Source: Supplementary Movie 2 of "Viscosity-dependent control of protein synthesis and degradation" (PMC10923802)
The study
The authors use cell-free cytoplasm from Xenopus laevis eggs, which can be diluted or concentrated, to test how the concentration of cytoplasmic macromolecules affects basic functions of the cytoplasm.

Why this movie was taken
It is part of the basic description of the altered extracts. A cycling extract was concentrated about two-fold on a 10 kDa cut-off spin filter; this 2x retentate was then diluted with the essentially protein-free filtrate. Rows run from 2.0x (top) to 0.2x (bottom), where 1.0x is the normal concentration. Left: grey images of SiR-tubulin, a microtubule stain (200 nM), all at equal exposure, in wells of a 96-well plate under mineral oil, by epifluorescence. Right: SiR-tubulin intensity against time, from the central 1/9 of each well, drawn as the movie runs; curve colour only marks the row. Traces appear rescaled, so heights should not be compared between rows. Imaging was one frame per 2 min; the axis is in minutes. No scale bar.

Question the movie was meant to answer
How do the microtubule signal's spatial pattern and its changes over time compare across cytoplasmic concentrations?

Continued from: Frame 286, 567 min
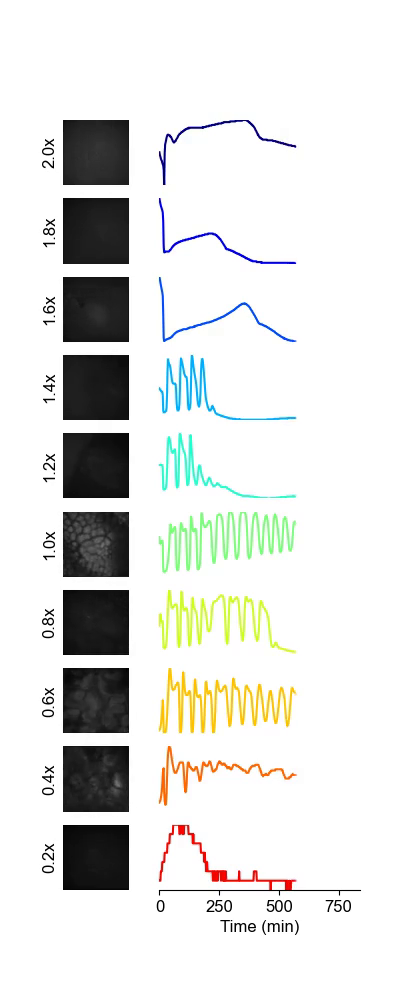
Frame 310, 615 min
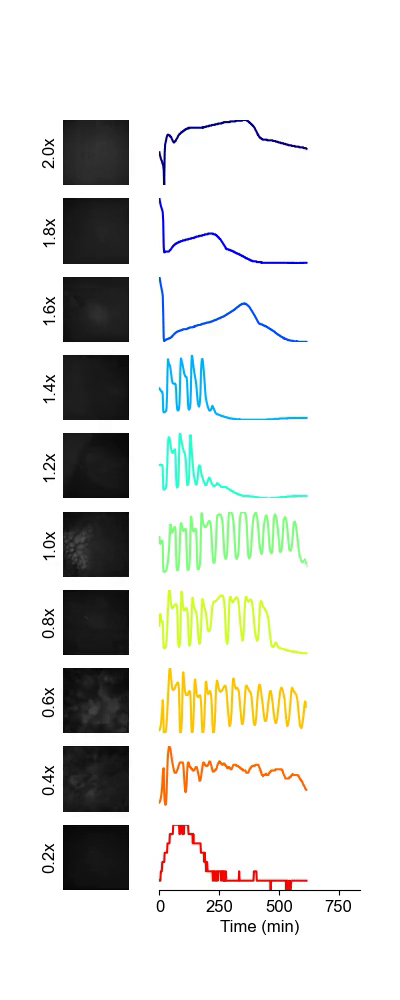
Cytoplasm at 1.0x is now losing its ability to rebuild microtubules, long after 1.4x, 1.2x and 0.8x did. A dark band again crosses the compartments, but only part of the field regrows behind it. Fresh clustered asters appear on one side by about 575–583 min and brighten next to it by 599 min, while the rest of that side stays empty for nearly 50 min, longer than its recent 40 min cycle. The boundary of this empty zone advances steadily and squeezes the active territory from about 70% of the well at 567 min to a quarter at 615 min, a dimming cluster at the opposite margin. Two kinds of loss therefore seem to overlap: a cycling band that regrows and a slower void that does not. The void resembles the earlier failures, so spreading apoptosis is again a candidate beside lasting arrest, energy depletion or contraction.

The 0.6x extract manages one more regrowth: its broad patches fade by about 583 min, then compact foci brighten and join into a patchy array by 601–607 min. It covers only about a third of the well, against nearly two thirds before, and is already dimming at 615 min, so this extract is weakening too.

The 0.4x signal falls steadily as its bright arc and patches dim, which may be a slow dip or the start of failure. The other wells barely change.

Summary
Egg cytoplasm without cell boundaries alternates between interphase, when microtubules form asters, and a low-polymer state that is probably Cdk1-driven mitosis; Cdk1 was not measured. SiR-tubulin dropped at about 15–19 min in most wells, nearly together from 0.8x to 1.4x and last at 0.4x; flow may have contributed at 1.8x and 2.0x. Asters grew from about 26 min, met by 48 min, and divided the cytoplasm into cell-like compartments. From 0.8x to 1.4x these collapsed at 68–80 min and reformed, with cycles of roughly 35–75 min. Loss and regrowth increasingly crossed the wells as travelling fronts, most clearly at 1.0x and 0.8x. Each cycling well then failed. From 0.8x to 1.4x a slower void that never regrew squeezed the active territory, finished by about 257 min at 1.4x, 310 min at 1.2x, 525 min at 0.8x and 650 min at 1.0x. The 0.6x and 0.4x arrays also faded by about 660 min, and nothing regrew before the end. From 1.6x to 2.0x, one-way dark fronts swept the diffuse signal away at about 200–440 min.

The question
The movie answers much of it. Repeated microtubule cycles with asters occur from 0.6x to 1.4x, so the system tolerates more than a two-fold range. At 0.4x, patchy arrays collapse and regrow as fronts about every 60 min, then the signal decays to ripples. At 0.2x neither arrays nor cycles are detected, but the signal moves only in grey-level steps, so weak assembly could be missed; in the companion series diluted from unconcentrated extract, 0.2x forms faint foci and 0.3x forms compartments and cycles. From 1.6x to 2.0x, diffuse signal persists without asters. In the second interphase the cycle takes about 40–45 min from 0.8x to 1.4x, 47 min at 0.6x and about 60 min at 0.4x; later periods drift. Richer extracts tend to fail sooner, except that 1.0x outlasts 0.8x. The 80 and 241 min frames show the spatial comparison; the traces at 615 min show the temporal one. One well per condition, rescaled traces and out-of-phase regions within the measured area prevent precise thresholds.

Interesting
First, the terminal voids. Using the field width from the companion movie's scale bar (about 2.6 mm, assuming the same magnification), their edges move at roughly 15–30 µm/min. In similar extracts apoptotic waves travel at about 28 µm/min and destroy the microtubule signal, against about 60 for mitotic waves, and dilute extracts live longer (PMC11237086). Apoptosis is therefore a strong candidate, but contraction, local arrest or energy depletion are not excluded. A caspase-3/7 reporter with and without a caspase inhibitor, plus inert tracer beads to detect contraction, would decide.

Second, nearly synchronous early transitions give way to slanted fronts, as reported for other cycling extracts (PMC7755385, PMC11237086), and at 0.8x the leading side reverses between 265 and 324 min. Local clocks may drift apart, or pacemaker regions may take over through coupled Cdk1 activity. I am confident of the fronts, less of coupling. A Cdk1 FRET sensor, with barriers cutting the cytoplasm, would distinguish relayed waves from independent phase differences.

Third, 1.6x and 1.8x lose signal early but never form asters. Highly concentrated extracts tended to arrest in mitosis with depolymerised microtubules in related work (PMC11237086), which fits best; blocked assembly in interphase through crowding or incomplete mixing remains possible. Cyclin B and Cdk1 assays, followed by dilution to 1.0x, would show which state they hold and whether it is reversible.

